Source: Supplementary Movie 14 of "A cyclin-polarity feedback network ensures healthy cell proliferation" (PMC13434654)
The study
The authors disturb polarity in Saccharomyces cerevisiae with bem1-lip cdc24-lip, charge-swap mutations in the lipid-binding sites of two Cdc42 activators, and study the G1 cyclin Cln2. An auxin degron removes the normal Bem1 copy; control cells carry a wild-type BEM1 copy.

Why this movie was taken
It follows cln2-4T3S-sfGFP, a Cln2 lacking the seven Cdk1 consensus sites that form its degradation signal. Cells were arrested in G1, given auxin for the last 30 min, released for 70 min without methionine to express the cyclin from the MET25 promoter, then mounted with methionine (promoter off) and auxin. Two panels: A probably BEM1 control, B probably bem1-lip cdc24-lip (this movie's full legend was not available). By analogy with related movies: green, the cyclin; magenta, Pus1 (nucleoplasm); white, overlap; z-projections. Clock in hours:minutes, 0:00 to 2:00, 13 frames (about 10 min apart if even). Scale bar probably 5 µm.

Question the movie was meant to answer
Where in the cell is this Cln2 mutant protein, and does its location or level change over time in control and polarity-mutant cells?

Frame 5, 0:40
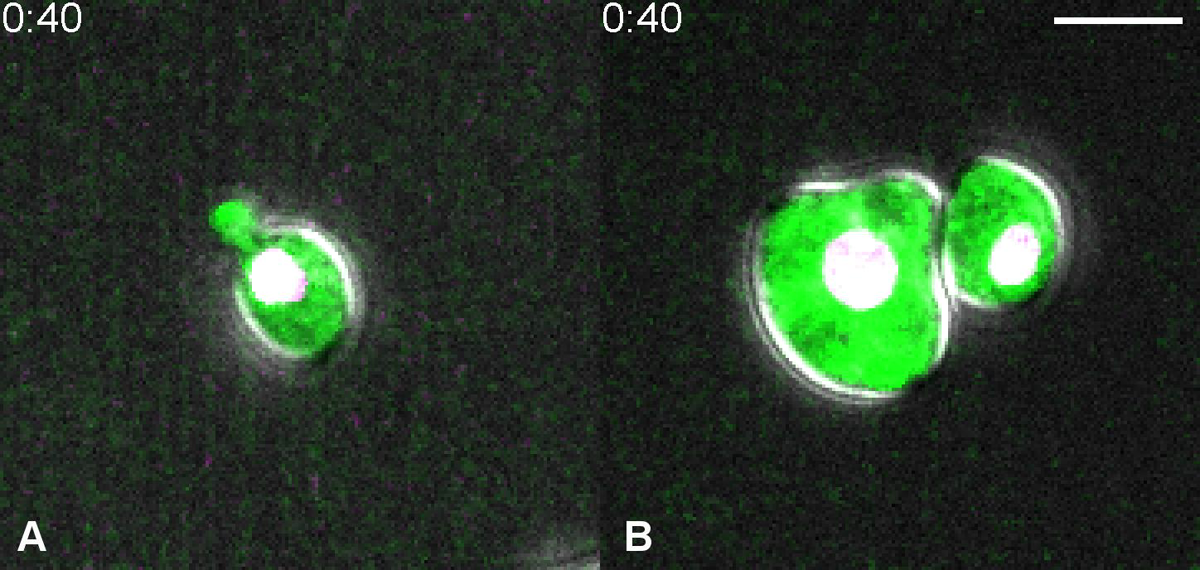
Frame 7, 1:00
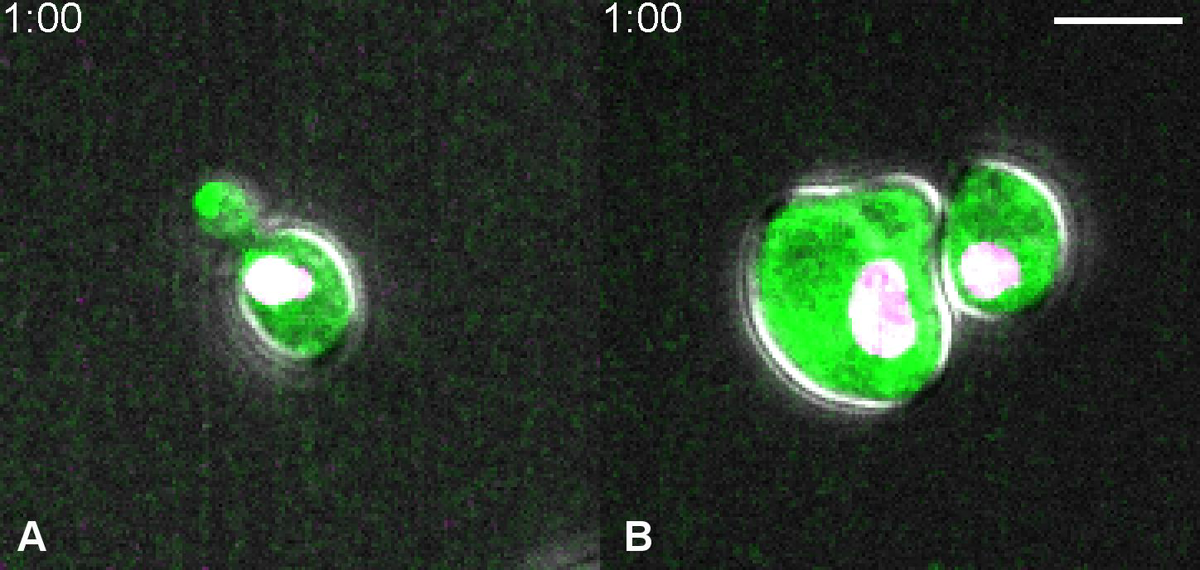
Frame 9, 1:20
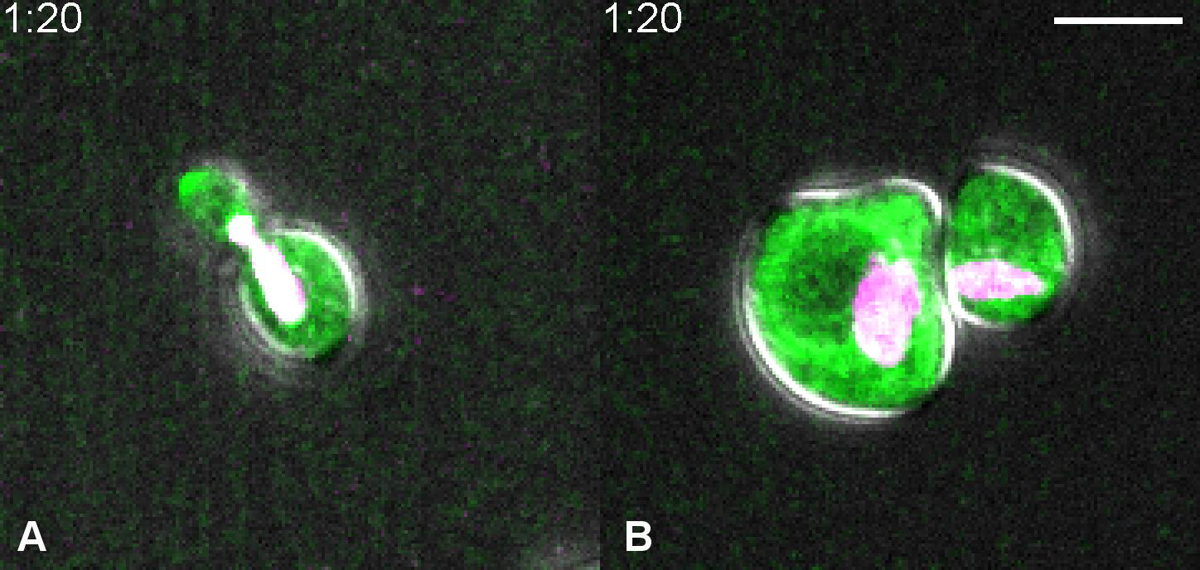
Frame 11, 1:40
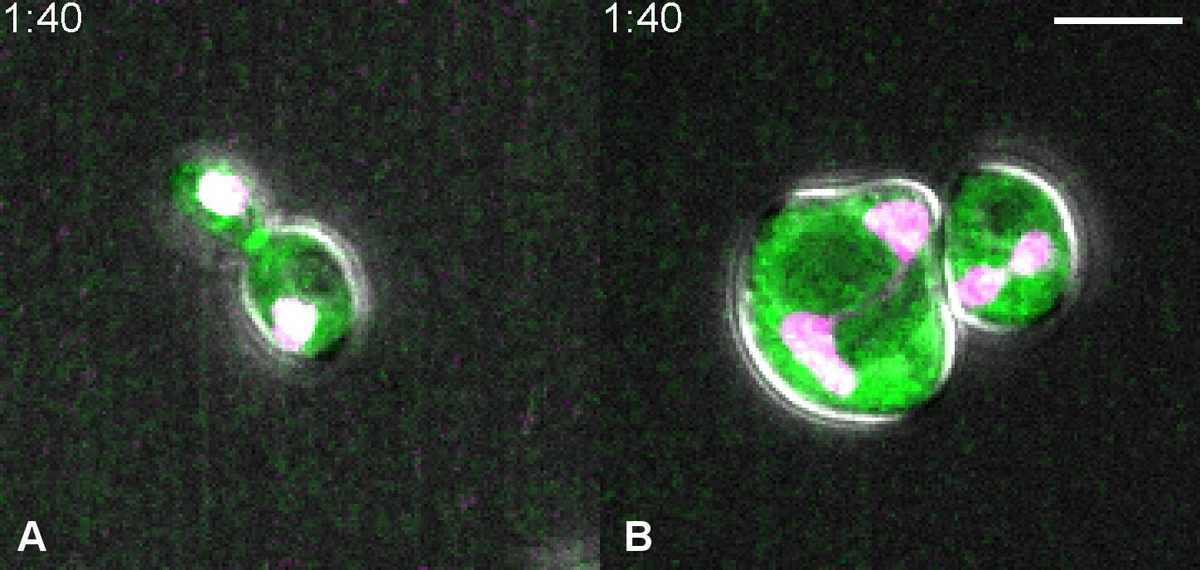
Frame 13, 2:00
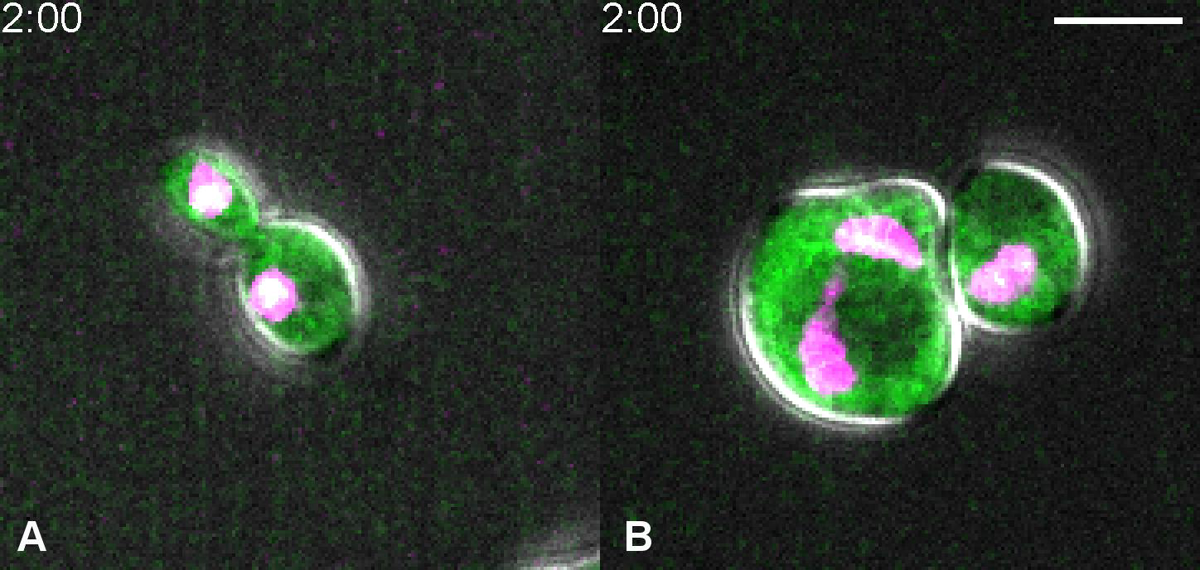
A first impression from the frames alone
Unbudded cells full of stabilized Cln2 start nuclear division on nearly the same schedule as the budded control. Seen: the control nucleus is a rod through the neck at 1:20 and two masses at 1:30. The smaller mutant nucleus is stretched at 1:20 and a dumbbell at 1:30. The larger mutant has two masses joined by a thread at 1:30. Neither mutant has a bud. Known: the Swe1 morphogenesis checkpoint normally delays nuclear division when budding fails. Inference: the checkpoint is weak, overcome by large cell size, or bypassed by persistent Cln2-Cdk1, which would separate the nuclear cycle from polarity. Three cells and uncertain synchrony limit the claim.

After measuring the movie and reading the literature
Budless yeast cells divide nuclei beside budded control
In one movie, 2 of 2 yeast cells that failed to bud and carried a long-lived cyclin split their nuclei within about ten minutes of the single budded control cell; the paper already reports such budless division, and three cells cannot show whether the cyclin made it earlier than usual.

The claim's deciding tests were not available. There is no marker of cycle entry in this movie, no swe1 deletion, and no second movie of the strain. The one published test that bears on it, Cdc28 Y19 phosphorylation, came out against a bypass: the authors call it comparable in CLN2 and cln2-4T3S lip cells, though by a different protocol.

What is seen is sound but small. In 2 of 2 unbudded mutant cells the nucleus divides within about ten minutes of 1 of 1 budded control. The control is a rod through the neck at 1:20 and two masses 5.7 um apart at 1:30. The small mutant stretches at 1:20 and is a dumbbell at 1:30; the large one is two masses 5.4 um apart at 1:30 with a thread that lasts to 2:00. Pus1 marks nucleoplasm, so chromosome separation is unseen, and the small cell looks like one mass again at 2:00.

Whether the delay is missing cannot be told. Yeast without a bud normally hold back nuclear division through Swe1, for a limited time. The movie starts about 70 minutes after release, so these nuclei divide at about 150-160 minutes, when roughly a third of the paper's lip CLN2 cells are already multinucleate (by eye, in a different strain background). The control buds late, at 80-90 minutes. If the mutants entered the cycle earlier, an ordinary delay would fit. Leaky cln2-4T3S before induction in the lip strain makes that plausible.

Several measurements go against this reading. Late budding is general in this protocol. Unbudded lip cells take 177 minutes on average from SPB separation to anaphase, and few if any take less than about 130, so the mutants would have had to separate SPBs very early. Under the same protocol, 0 of 1 lip CLN2 cell and 0 of 3 lip 22A cells clearly divide by 2:00. Across the movies opened, only 2 of 4 unbudded lip CLN2 cells divide. An acceleration by stable Cln2 therefore stays open, at about one in five to one in four.

Against acceleration, mutant nuclear Cln2 was falling before division and cln2-24D lengthens the delay. Size is unlikely as the cause, since the small cell elongates no later.

The source paper is the nearest known work and already reports budless nuclear division after a transient Swe1 delay; cdc24-1 cells do the same. Supplementary Fig. 12b stops before this event. What remains new is the 4T3S timing, in two cells.

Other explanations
1. Stable Cln2 shortens or bypasses the delay (about 25%). For: 2 of 2 4T3S lip cells divide by 1:30, against 0 of 1 lip CLN2 and 0 of 3 lip 22A cells by 2:00 under the same protocol; the interval is short compared with Fig. 2c. Against: Y19-P comparable; nuclear Cln2 falling before division; cln2-24D, with prolonged cytoplasmic Cln2, has a longer delay.
2. Chance or choice of cells from a broad distribution (about 10%). For: three cells, and roughly a third of lip CLN2 cells are multinucleate by 150 min. Against: both cells divide together.
3. Large size overcomes the checkpoint (about 5%). For: B1 is large. Against: B2's nucleus is control-sized (about 4 um2; B1 about 7) and it elongates no later.
4. Nuclear shape change without anaphase (about 5%). For: Pus1 is not DNA; B2 is one mass again at 2:00; B1's thread never breaks. Against: 5.2-6.5 um separation in B1 and a rod-to-dumbbell sequence like the control's.

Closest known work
PMC13434654 (source, opened) is nearest: same mutant, unbudded nuclear division, the Swe1 delay and its loss in Y19F, timing for CLN2, 24A and 24D. What is left as new is only the timing in cln2-4T3S lip cells, here 2 cells.
PMC7876276 (opened): cdc24-1 cells released from G1 without budding; about 15% had divided nuclei at 120 min and 40% without haspin (ALK1). Same phenomenon, no Cln2 manipulation.
PMC2714844 (opened): CLN1 overexpression worsens a cdc28 mutant ascribed to delayed mitotic progression; no unbudded division timing in the passages read.
PMC1459270 (not opened, search result): spindle position checkpoint review, a lead for the persistent bridge.

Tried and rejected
First segmentation used a wrong scale-bar length (574 px), corrected to 127 px and rerun. Green is clipped, so no concentrations. Cell areas merged the two B cells, so nuclear size was used. My earlier draft treated the control as a hand-picked late cell and gave ordinary delay 80%; the general late budding in Supplementary Fig. 12c-d and the long intervals in Fig. 2c count against that, so it was lowered. Movies 10 and 11: no clear division in their unbudded cells.

